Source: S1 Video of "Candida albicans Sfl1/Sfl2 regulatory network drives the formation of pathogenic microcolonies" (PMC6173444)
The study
The authors grow the fungal pathogen Candida albicans on surfaces under continuous liquid flow, as a model of surfaces bathed in saliva, and compare wild-type cells with gene deletion strains.

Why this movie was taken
It is the wild-type reference for the flow assay. Yeast from an overnight culture are pumped in YPD medium at 37°C through a plastic-bottomed flow chamber (shear 0.8 dynes/cm²). For the first 2 h the circulating medium carries cells (1 × 10⁶ per ml); after that the medium is cell-free and is filtered before it returns. The paper used two wild-type strains (CAI4 and SN250); which one is shown is not stated. Single panel, transmitted-light darkfield: no fluorescent marker, material that scatters light looks bright on black. Flow runs from right to left. The red clock gives hours, 0 to 26 h; images every 2 min until 2 h, then every 15 min, so playback speed jumps at 2 h. Red scale bar 100 µm.

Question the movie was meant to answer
What do wild-type cells do on the surface over time under flow at 37°C?

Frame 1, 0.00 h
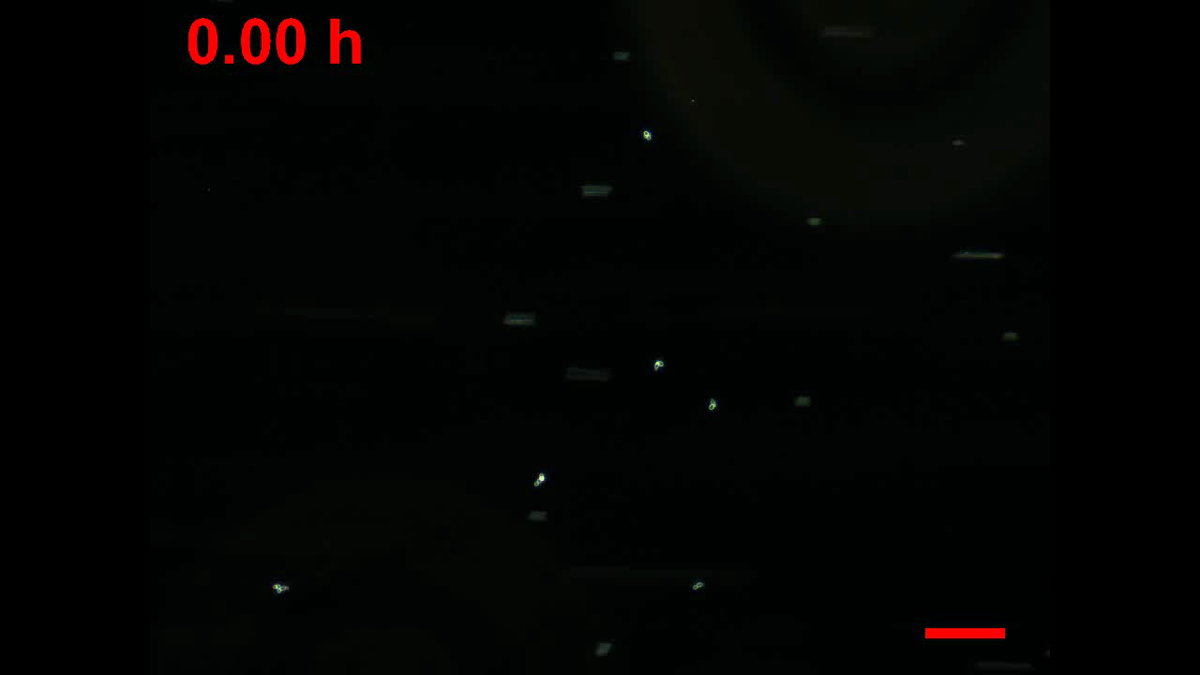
Candida albicans can grow as budding yeast or as hyphae, long filaments that extend at their tips. In other work, moving resting yeast into fresh rich medium at 37°C relieves quorum-sensing repression and activates cAMP–PKA signalling [PMC3139633]. This drives hyphal growth and puts adhesins such as Als3 and Hwp1 on the wall, which bind cells to surfaces and to each other. Flow brings cells and nutrients to the surface, but its drag pulls on every attached cell, so colonisation depends on attachment and growth outpacing detachment. The experiment asks how that balance plays out over 26 h. Once the medium is cell-free and filtered, at 2 h, new biomass should come mainly from cells already attached.

At 0 h, seeding has just begun and the surface is almost bare. Six sharp, compact scatterers, the size of single yeast or small budding groups, are probably resting on the plastic, though one frame cannot prove attachment. About ten dimmer ones are slightly blurred or drawn out along the flow, so they are probably drifting; the longer, fainter streaks are probably cells higher in the channel, where flow is faster. No filaments are visible, as expected for cells fresh from an overnight yeast culture.

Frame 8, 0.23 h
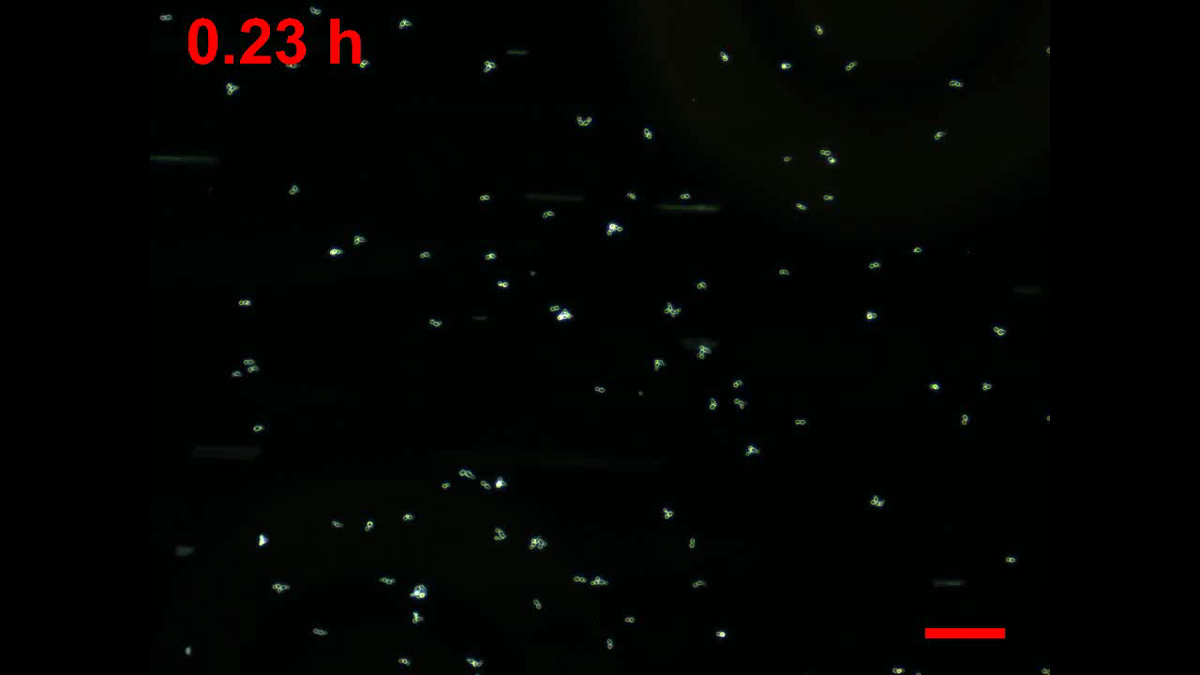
The yeast are colonising the plastic by capture from the flow: attached cells and small groups rise from under ten to roughly 80–90 in 14 min, at a fairly steady pace. Division is far too slow to explain this, and most newcomers appear on empty plastic and then hold position against the drag. Many arrive already as doublets, probably mothers with buds, and others as ready-made clusters. This early grip probably relies on yeast-phase adhesins and wall hydrophobicity, because hyphal adhesins have had little time to accumulate.

Capture is not always permanent: of the six sharp scatterers present at 0 h, five keep their places, but the brightest group leaves its site within 4 min and a compact group appears about 50 µm downstream, either the same cells re-caught or new arrivals. No germ tubes are visible, consistent with the lag usually seen after 37°C induction.

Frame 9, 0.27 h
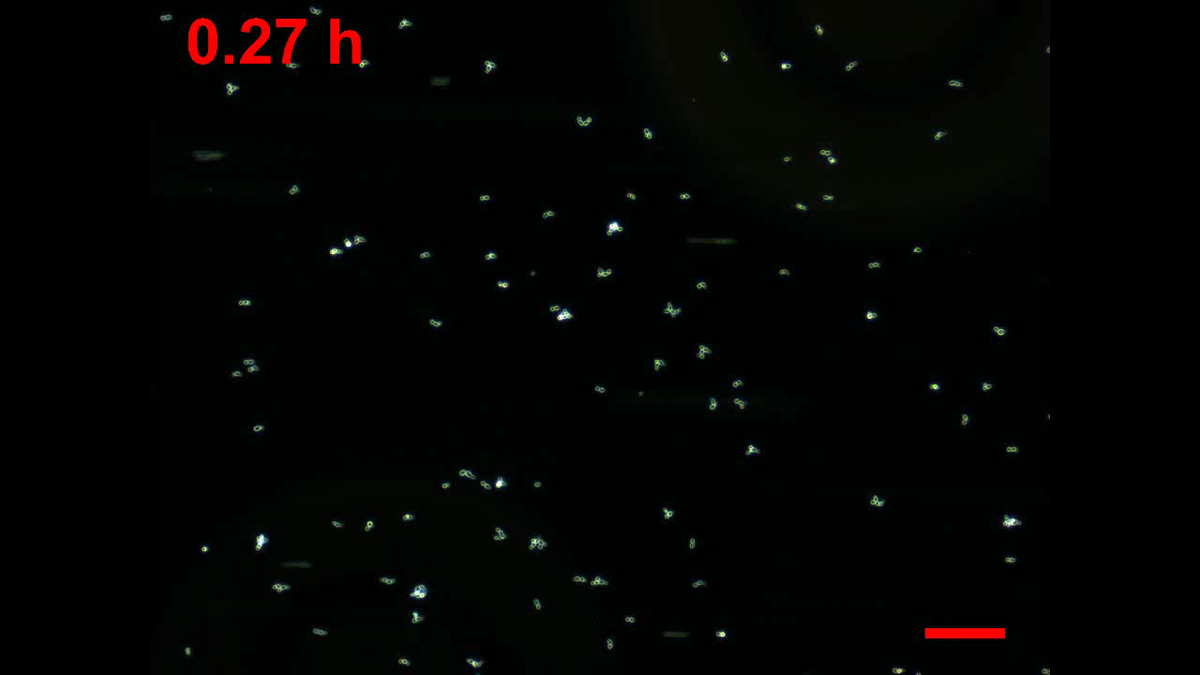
The yeast are still settling by capture from the flow, and losses remain small beside gains. In these two minutes about five new items hold position: a doublet and a ready-made cluster at the upstream side, plus several smaller arrivals. One of these lands between two groups already attached, so it may have been held by cell-cell contact or local flow disturbance, although one case could be chance. The upstream cluster contains several cells on plastic that was bare before, so it must have arrived preformed.

A doublet in the central-right area is lost, confirming that some attachments are weak or reversible at this shear. Nearly all the other attached cells keep both place and orientation, suggesting firm holds rather than rolling, probably through several wall contacts or adhesins. The gain is below the earlier average of five to six per minute, but two minutes are too short to call a slowdown. Still no germ tubes are visible.

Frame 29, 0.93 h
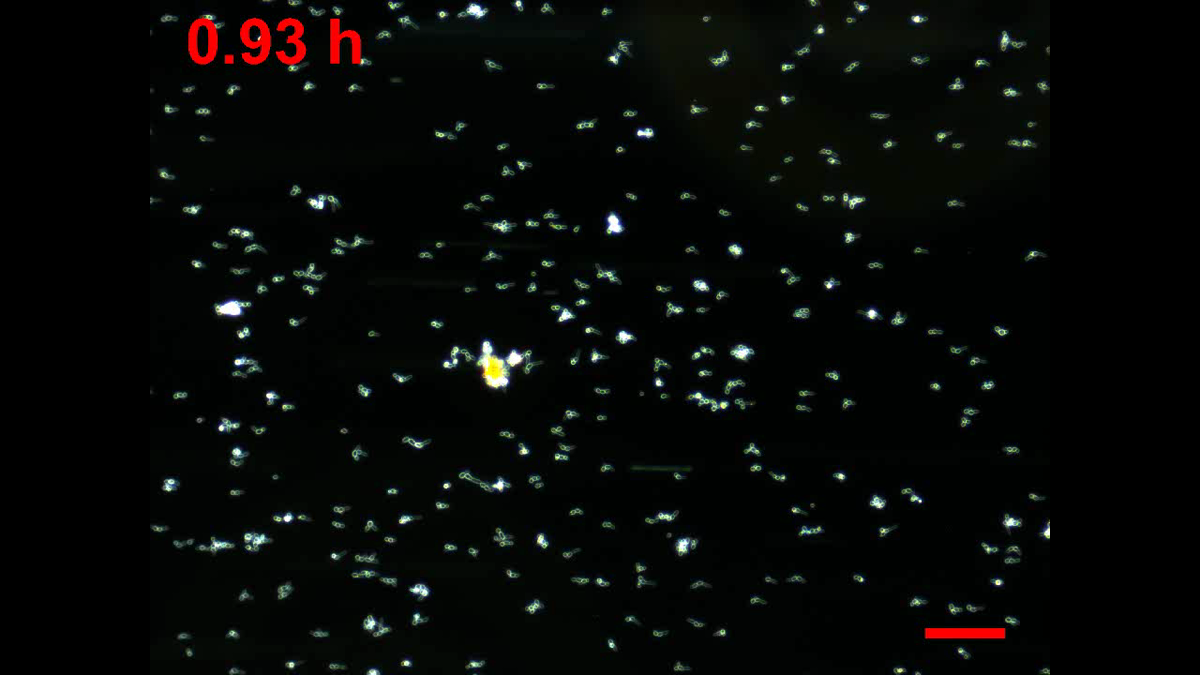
The wild-type cells have begun switching from yeast to hyphal growth while capture from the flow continues. Short germ tubes become visible by about 0.6 h, and by 0.93 h many attached yeast carry a narrow extension. In the lower left, one yeast has extended a tube across the gap to a neighbouring group. The roughly half-hour lag fits the time needed to switch on hypha-specific genes and polarise wall growth at one site; adhesins such as Als3 and Hwp1 are probably now reaching the new walls.

Most earlier cells hold their sites, and attached groups rise roughly threefold, still mainly by capture, since these yeast are elongating rather than dividing freely. Large clumps also land preformed: one by 0.5 h and another, about 50 µm wide, between 0.7 and 0.83 h. They may be germinating cells that stuck together in circulation, or material shed upstream; the larger one's exceptional scatter could even include debris.

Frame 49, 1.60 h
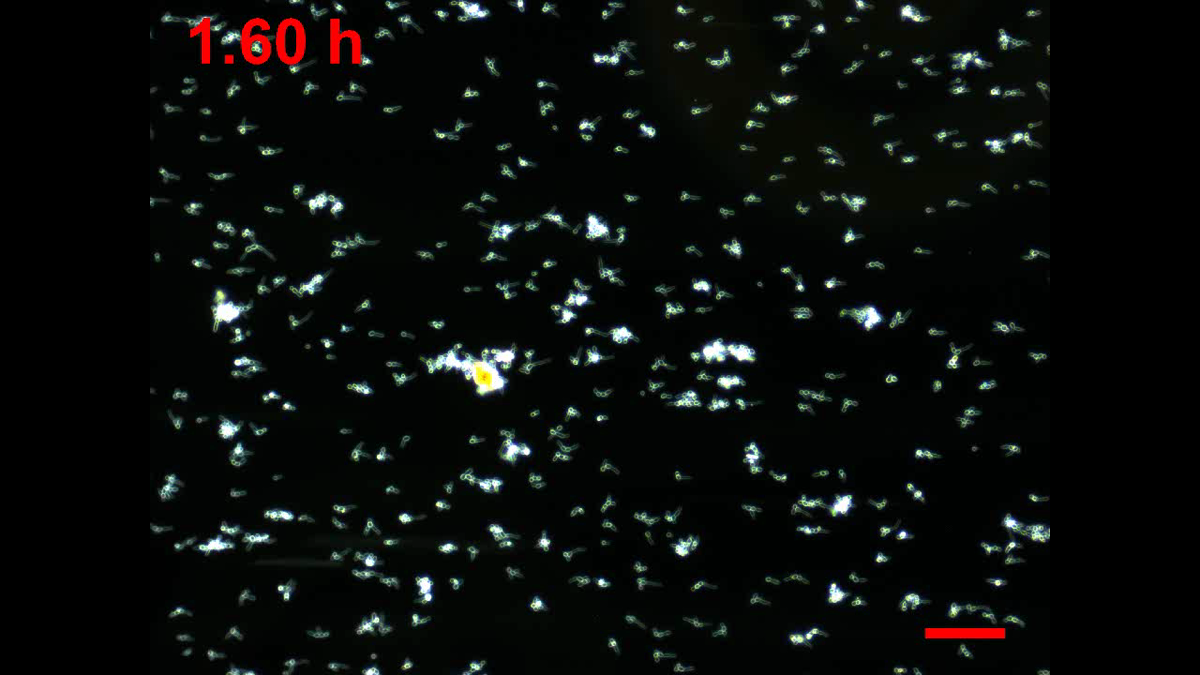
The attached cells are now becoming landing sites: newcomers increasingly build existing groups into larger clusters, while the number of separate groups rises much less than before. Just right of centre, two neighbouring groups join into a row along the flow. Clusters also grow by relocating: at lower right one attached cluster moves about 40 µm downstream between 1.50 and 1.53 h and stops against a neighbouring group, and another, newly caught beside a group, lets go by 1.57 h and a similar one settles about 80 µm downstream. Other work has seen cells roll along the surface in such flow [PMC5715965]. Adhesins such as Als3 and Hwp1, on both attached and circulating germinating cells, probably favour cell-cell binding, helped by local slowing of flow.

Germ tubes lengthen only modestly, so capture still outweighs hyphal growth. Among isolated cells that lengthen mainly along the flow, about three in four do so on their upstream side, perhaps because of how they landed or pivoted.

Larger groups also face more drag. A roughly 50-µm clump present at 1.03 h is gone by 1.07 h, and an upper-central cluster shifts about 15 µm downstream as it enlarges, so some clusters are loosely anchored. Most single cells and doublets hold firm.

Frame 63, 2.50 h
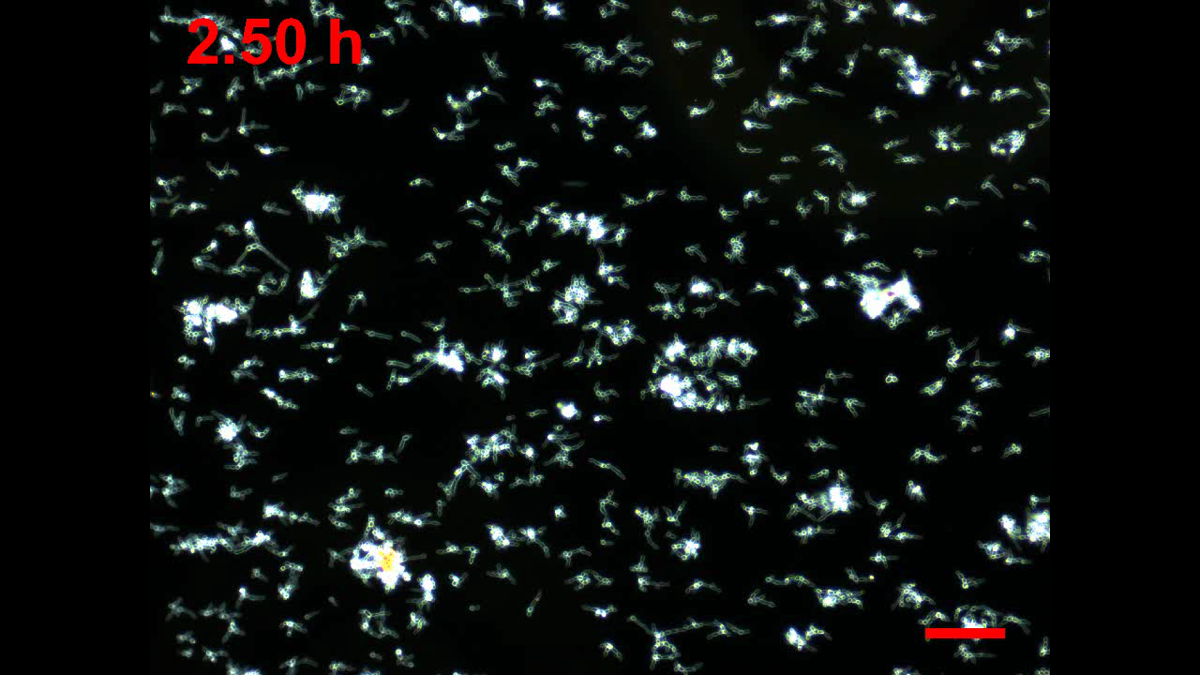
The attached cells are shifting from capture towards growth by hyphal extension. Between 2.00 and 2.50 h, after seeding ends, germ tubes lengthen markedly across the plastic, many reaching a few tens of micrometres and bridging neighbouring groups. Most isolated cells that lengthen along the flow do so on the upstream side, so drag does not simply trail the tubes downstream. Tip growth, probably driven by polarised delivery of wall material, now adds much of the new biomass and more surface for contact.

Before 2 h, capture continues in large steps. A clump lands at lower left by 1.77 h, and another settles beside an existing cluster at right and packs against it. Between 1.80 and 1.83 h a doublet beside a cluster is replaced, just downstream, by a cell with tubes about 30 µm long: either it germinated in suspension, or it is the same cell swung round. A few compact groups still appear after 2.00 h, perhaps shed from upstream.

The densest central clump is lost between 2.00 and 2.25 h, the interval in which the medium is switched, leaving neighbouring filaments in place, so it was weakly held above a firmer layer. The new lower-left clump has a similar core with germinating cells at its margin, making aggregated cells likelier than debris.

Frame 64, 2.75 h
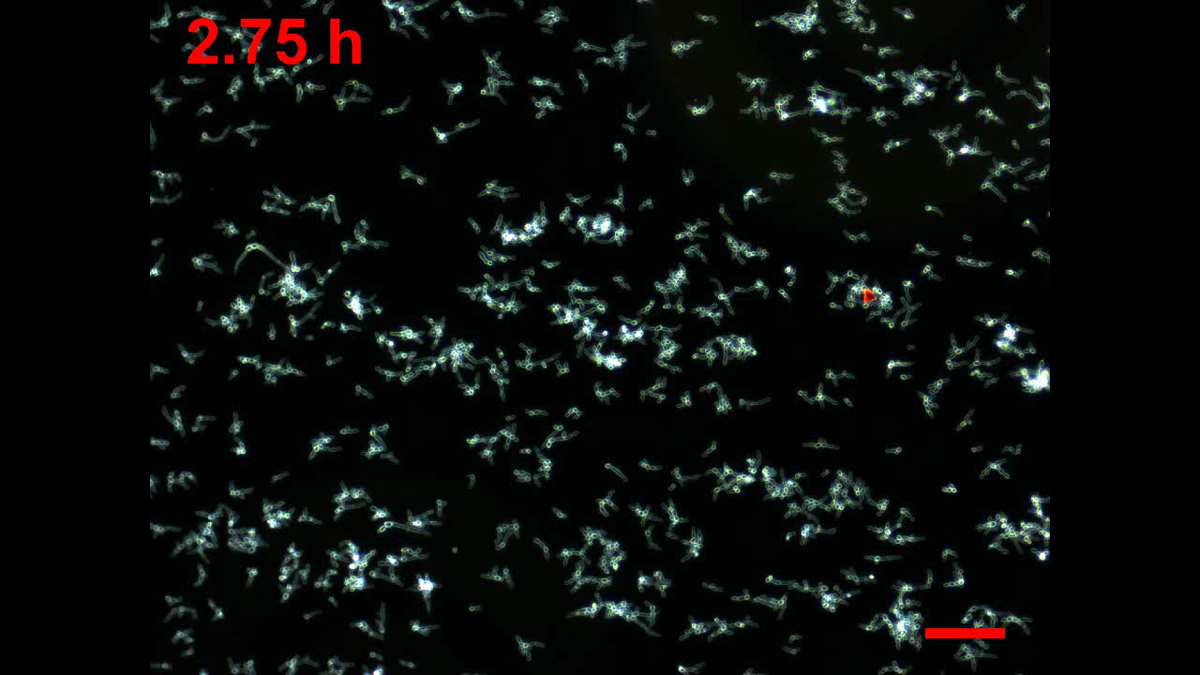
Detachment and rearrangement now outweigh growth. In 15 min about 40% of the covered area is stripped or displaced, and a third of what remains lies on plastic that was bare. The thickest aggregates shed most of their cells: the bright cores of the lower-left clump and the large cluster at right largely disappear, leaving looser germinating cells, and the packed group just right of centre thins out. This suggests that cells stacked into the flow are held more weakly than those beneath.

Loss is not confined to clumps. Single cells and small groups leave or change arrangement about as often as large ones, in every part of the field, while new loose clusters of tube-bearing cells appear on once sparse plastic, including at lower centre and the right side. These are too large to have grown in place, so they are probably cells shed upstream and re-caught. So much change at once fits a brief disturbance along the channel, such as a flow surge or passing bubble, though nothing here records the flow.

Some cells hold, including a lone filament near the centre and a row at lower right. Tubes lengthen only slightly.

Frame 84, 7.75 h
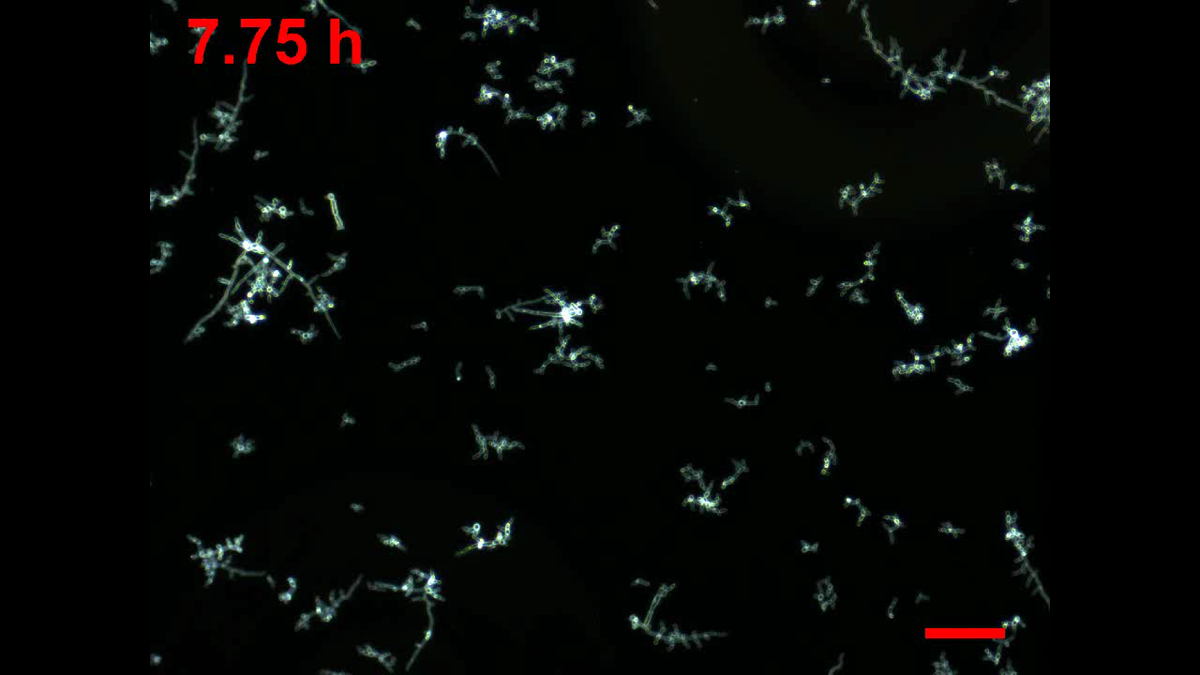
The wild-type population is being thinned in steps to a minority of well-anchored founders, some of which grow strongly as hyphae. At 3.25, 3.75, 4.75, 5.50 and 6.75 h, roughly 35–40% of the covered area is stripped or displaced within one 15-min interval. Between these steps nearly everything holds and cover regrows, doubling in about 1.1–1.3 h. Smaller losses follow at 7.25 and 7.50 h, and cover ends below half that at 2.75 h. The large steps touch the whole field and take small groups as often as large ones, so repeated brief disturbances, probably surges or bubbles, fit better than steadily rising drag on bulk; fading adhesion may decide who survives them. In other work with this kind of flow cell, hyphal cells and lateral yeast also detach early at 37°C [PMC5715965].

The left colony includes the arched, two-armed filament already present at 2.75 h; its hyphae now exceed 100 µm and carry side branches or buds. Near the centre, a surviving clump extends several hyphae downstream. Many other survivors remain short, branched chains, so commitment to hyphal growth is uneven. Length alone does not secure a cell: the lone central filament elongates until 4.50 h, then goes in the 4.75 h step. Several contacts through a cluster may matter more.

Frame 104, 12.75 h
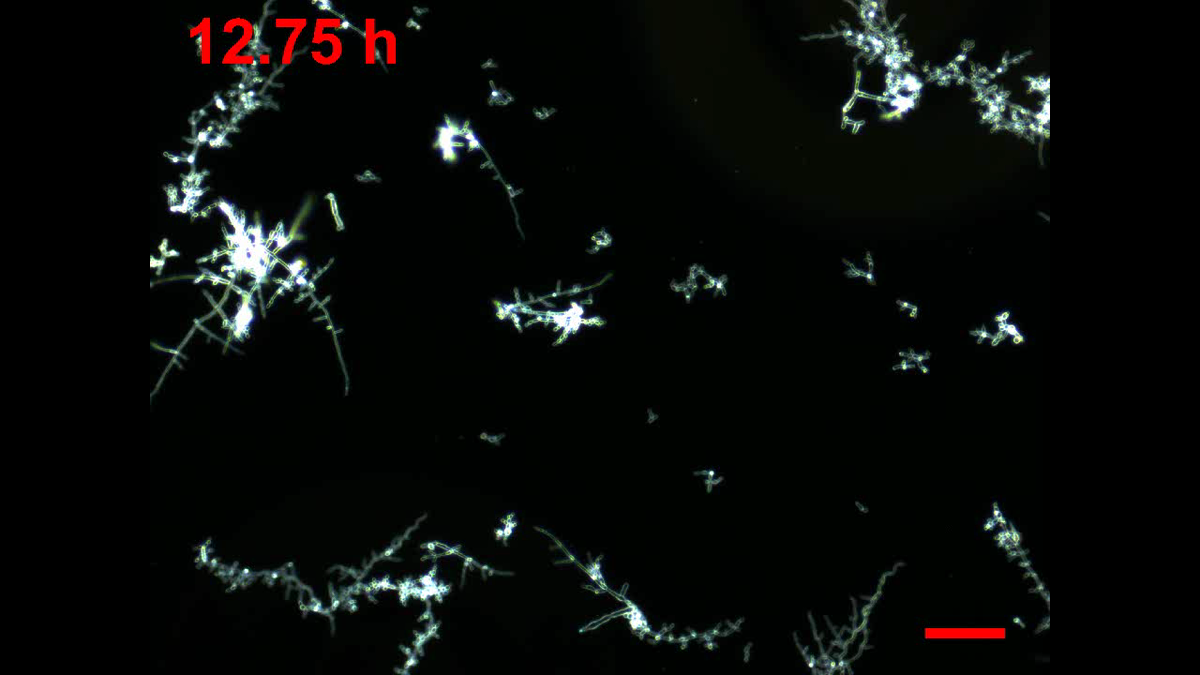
The surface now belongs to a few hyphal colonies, whose growth has begun to outpace loss, while most short, branched chains still wash away, chiefly in sudden losses at 8.50, 9.25 and 10.25 h. In the first, the left colony sheds chains lying between its hyphae, yet the hyphae stay, so this colony now derives largely from one early arched filament; other flow work also saw large colonies grow from a single branching hyphal cell [PMC5715965]. Its older segments then sprout side branches and short lateral cells, and its core thickens, with some hyphae rising out of focus, probably into the medium. Tips there and on the upper-central arched filament advance roughly 15 µm/h, but branching multiplies growth sites, so biomass rises faster than length. Neighbouring groups at lower left grow together by about 9.50 h, although the upper arm there loses its bulky end by 10.25 h.

Anchorage is local: a lower-central hypha swings downstream between 11.25 and 11.50 h while its base holds, so drag can bend a filament without uprooting it.

Many streaks cross the field at 11.50 h, coinciding with that swing, and again at 12.00 h. The medium is filtered, so these are probably cells shed upstream, and a brief surge may link the two events. One small group first appears on bare plastic around then and remains, suggesting limited recapture.

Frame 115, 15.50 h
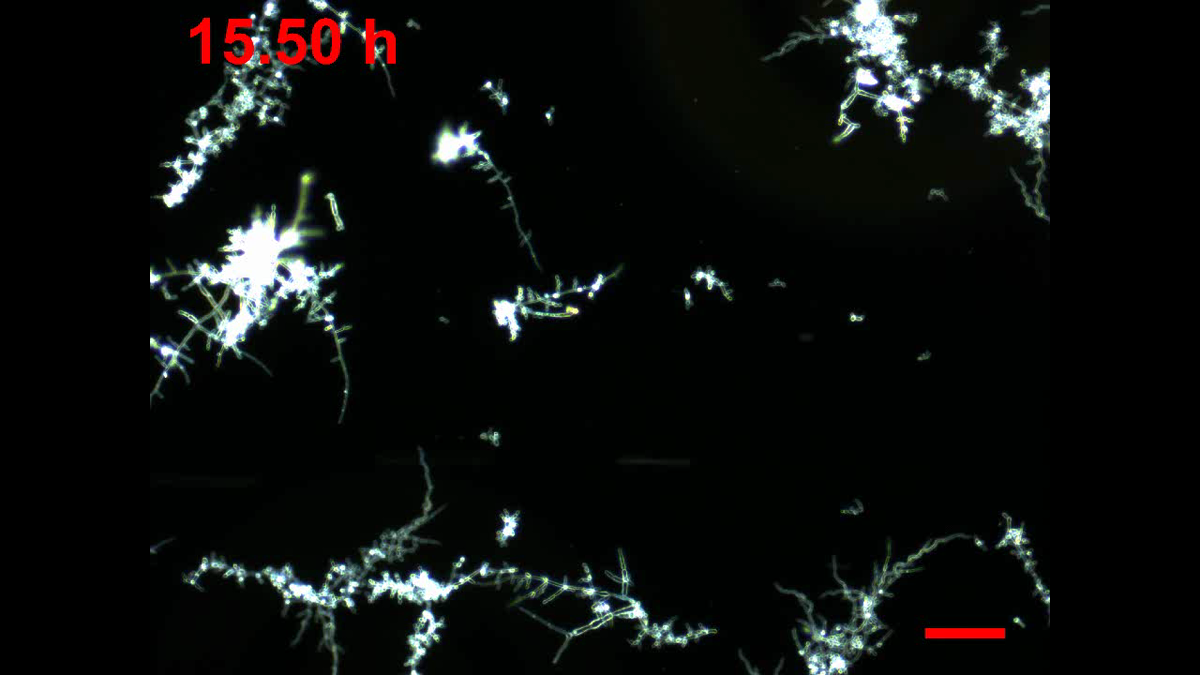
The surviving colonies now hold most of the biomass, growing while their loosely held parts and the short chains between them are stripped away. In the left colony, lateral growth packs the core and side branches thicken, while an out-of-focus hypha persists, probably projecting into the medium. Its lower right hypha and the upper-central one still advance about 12–15 µm/h, but one tip each in the lower-left and lower-right colonies gains roughly 90–100 µm, over 30 µm/h, so tips of the same population grow at very different rates.

Colonies also link by bending: the lower-central hypha swings between 14.00 and 14.25 h while its base holds, and by 14.50 h lies against the lower-left network. Adhesins may secure that contact.

The central clump loses its bulky upstream side between 14.50 and 14.75 h but keeps a hypha there, again suggesting that bulk exceeds local anchorage. Several short chains leave too. The few tiny newcomers, probably recaptured shed cells, do not replace them.

